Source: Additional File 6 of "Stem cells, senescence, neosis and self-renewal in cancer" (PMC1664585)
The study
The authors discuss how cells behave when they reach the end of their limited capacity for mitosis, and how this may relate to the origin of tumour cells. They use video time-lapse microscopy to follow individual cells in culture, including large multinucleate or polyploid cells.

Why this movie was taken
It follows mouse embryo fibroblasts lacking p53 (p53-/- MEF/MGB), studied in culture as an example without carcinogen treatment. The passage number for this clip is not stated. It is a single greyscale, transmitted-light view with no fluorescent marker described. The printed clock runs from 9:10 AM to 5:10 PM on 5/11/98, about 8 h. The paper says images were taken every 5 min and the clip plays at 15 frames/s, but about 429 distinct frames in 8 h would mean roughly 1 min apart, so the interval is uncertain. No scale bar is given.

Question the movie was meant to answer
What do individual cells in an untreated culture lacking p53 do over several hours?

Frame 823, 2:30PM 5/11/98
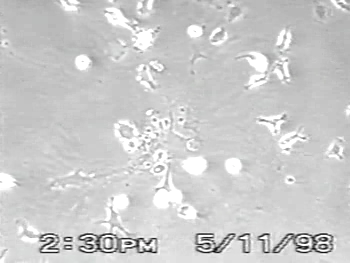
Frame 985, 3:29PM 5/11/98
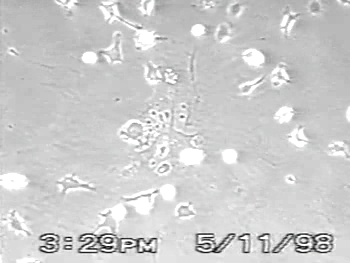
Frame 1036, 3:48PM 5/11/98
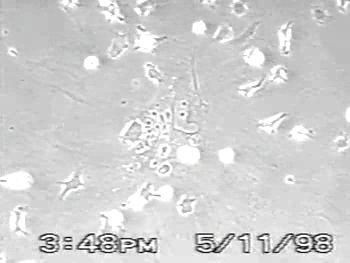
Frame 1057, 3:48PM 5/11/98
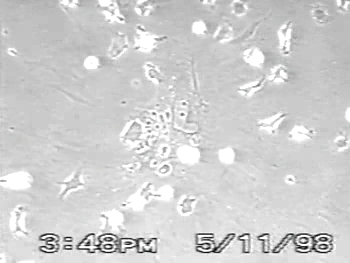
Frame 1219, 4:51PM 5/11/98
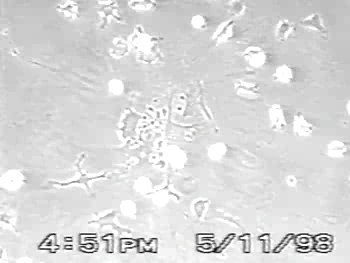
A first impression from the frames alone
Unlike objects drift inward to one centre, possibly carried on the surface of a giant thin cell. Seen: a small dark speck not mentioned in the notes moves steadily toward the cluster from 2:18 (frame 771) until it lies at the cluster's edge by about 4:13 to 4:26, a path of roughly two round-cell diameters. The two dark bodies of the core hardly move for most of that time. A faint small ring that appears above the cluster at 3:42 also approaches and is hard to see by 5:04. The upper-left sphere, which had wandered little for hours, moves down the same side at a fairly even pace from 3:48 to 5:10, by roughly three of its own diameters, with no obvious leading process until 5:04. The small ring at far right stays fixed, so this is not stage drift. Established: actin retrograde flow carries particles bound to a spread cell's upper surface toward its centre. Inference: the 'empty' area is the lamella of a giant cell, and the objects ride on it. This would explain how a round cell travels without crawling, and it is better evidence for a giant cell than the fine lines alone. Alternatives are pulling on invisible retraction fibres, retraction of a whole margin, or independent migration of the sphere.

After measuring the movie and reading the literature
Faint material beside a cell cluster creeps inward
In one movie of p53-lacking mouse cells, a speck, a small ring and a round cell close in on a vesicle cluster while very faint folds in the seemingly empty dish also creep inward, most clearly on the left; but the round cell starts about two hours after the speck and moves faster than the folds, so carriage of the cell is not shown.

What is missing comes first. There is no membrane label or inhibitor, the core's own motion could not be subtracted because the two core tracks merged, and inward speed falls with distance instead of rising. The carrying mechanism is therefore untested.

What is seen: 3 of 3 named objects approach the vesicle cluster in one movie. The file holds 76 exposures about 6.3 min apart. The speck leaves the neighbourhood of the round cell at about 1:53 PM, travels 48 px and stalls at the cluster's upper-left edge about two hours later. The ring moves 16 px to that edge, and a thread joins it to the cluster from 4:07. The round cell moves 51 px inward from 3:36 to 5:10. The small ring at far right stays fixed.

The 'empty' area contains faint folds. With cells masked and static pattern removed, 97% of 37 upper-left and 97% of 33 lower-left patches move inward late in the movie. The right side is mixed, 62% of 21 and 61% of 36. A linear fit gives net convergence. But patches overlap, the threshold came from one shuffle, earlier flow maps showed almost nothing, and the centre is poorly fixed: an off-core point scored 92% against the core's 90%, and the fitted still point lies about 54 px from where the object paths meet. A thin layer creeping inward is likely, most securely on the left. One giant cell's lamella is a simple identity for it, but matrix or several thin cells would look alike.

Carriage of the round cell is weakly supported. It moved outward for about four hours, then stayed while the speck left from beside it. Once moving, it was about twice as fast as the folds behind it, though fold speed is biased low. It left just after apparent contact with a neighbour. Of 15 round-object tracks, 4 had a long inward stretch and 6 an outward one. For carriage, folds beneath it had moved outward with it earlier. For the speck, only one texture patch was close enough to compare.

Two other movies showed no convergence, one of them a giant C3H10T1/2 cell; no other p53-/- movie exists here.

The source passages and Figure 1 do not report this. The nearest opened work shows beads carried rearward on fibroblasts and viruses on retraction fibres. What remains is one uncalibrated example of a known kind of motion.

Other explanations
1. Sphere migrates itself, perhaps after contact: at 3:23-3:29 it elongates, a dark process seems to link it to a neighbour, it jumps 6 px and then leaves (one event). For: sudden late start, faster than folds, teardrop shape at the ring by 5:04. Against: near-straight path, mostly round outline; saturation would hide small processes. 0.4.
2. Tethers or retracting fibres: thread seen on the ring; a long fibre near the sphere shifts the same way as its outward move, y 71 to 66 at x=45. Ring 0.6, sphere 0.3; no thread seen on the speck. Does not alone explain the wider texture motion.
3. Folds lie in matrix or several overlapping thin cells pulled by the cluster: not separable without a label. 0.35.
4. The sphere drags the layer: fits fold sharpening near it, not lower-left motion. 0.15.
5. Stage drift, compression or halo: fixed ring and differing directions argue against it as main cause, under 0.05 for the objects and about 0.1 for the faint texture.

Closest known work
Nearest, opened in passages: PMC5299216. Beads on the lamellipodium of Swiss 3T3 fibroblasts move rearward with actin flow; it states that small bound objects go to the nucleus and that flow slows in the lamellum. Same: objects on a fibroblast going centripetally. Differs: beads and drugs, no giant cell, no cell as cargo.
PMC2518865, opened in passages: virus particles ride filopodia and retraction fibres to the cell body at 2.2 um/min. Same: inward carriage along thin structures. Differs: nanometre cargo.
Not opened, openings only: PMC7617726, PMC6334941, PMC8334289.
Left as new: only one uncalibrated example of inward-moving faint texture beside a vesicle cluster in a p53-/- culture. Whole-cell carriage was not found in three title/abstract searches, and is not shown here either.

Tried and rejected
First flow map (whole-movie median, no object mask for pairs) gave mostly zero vectors. Static patch correlation also stayed at or near zero, at most (1,1) px beside the sphere. Masking cells and subtracting a local-window median then showed motion: the result therefore depends on processing. Spot linking was sparse: upper left 3 of 4, 4 of 6 and 5 of 6 moving tracks inward in the three later windows, some of them on cells or the speck itself; lower left was mixed, including 4 inward and 5 outward early. Core-body tracks merged, so no core-subtracted velocity is claimed; a cluster vesicle moved up about 9 px from k55 to k75. Radial speed against distance: r -0.15, -0.34, -0.42, not the rise expected for uniform contraction. Alternative centres scored nearly as high as the core or higher. Slopes of oblique folds in kymographs were not used as speeds because of the aperture problem.

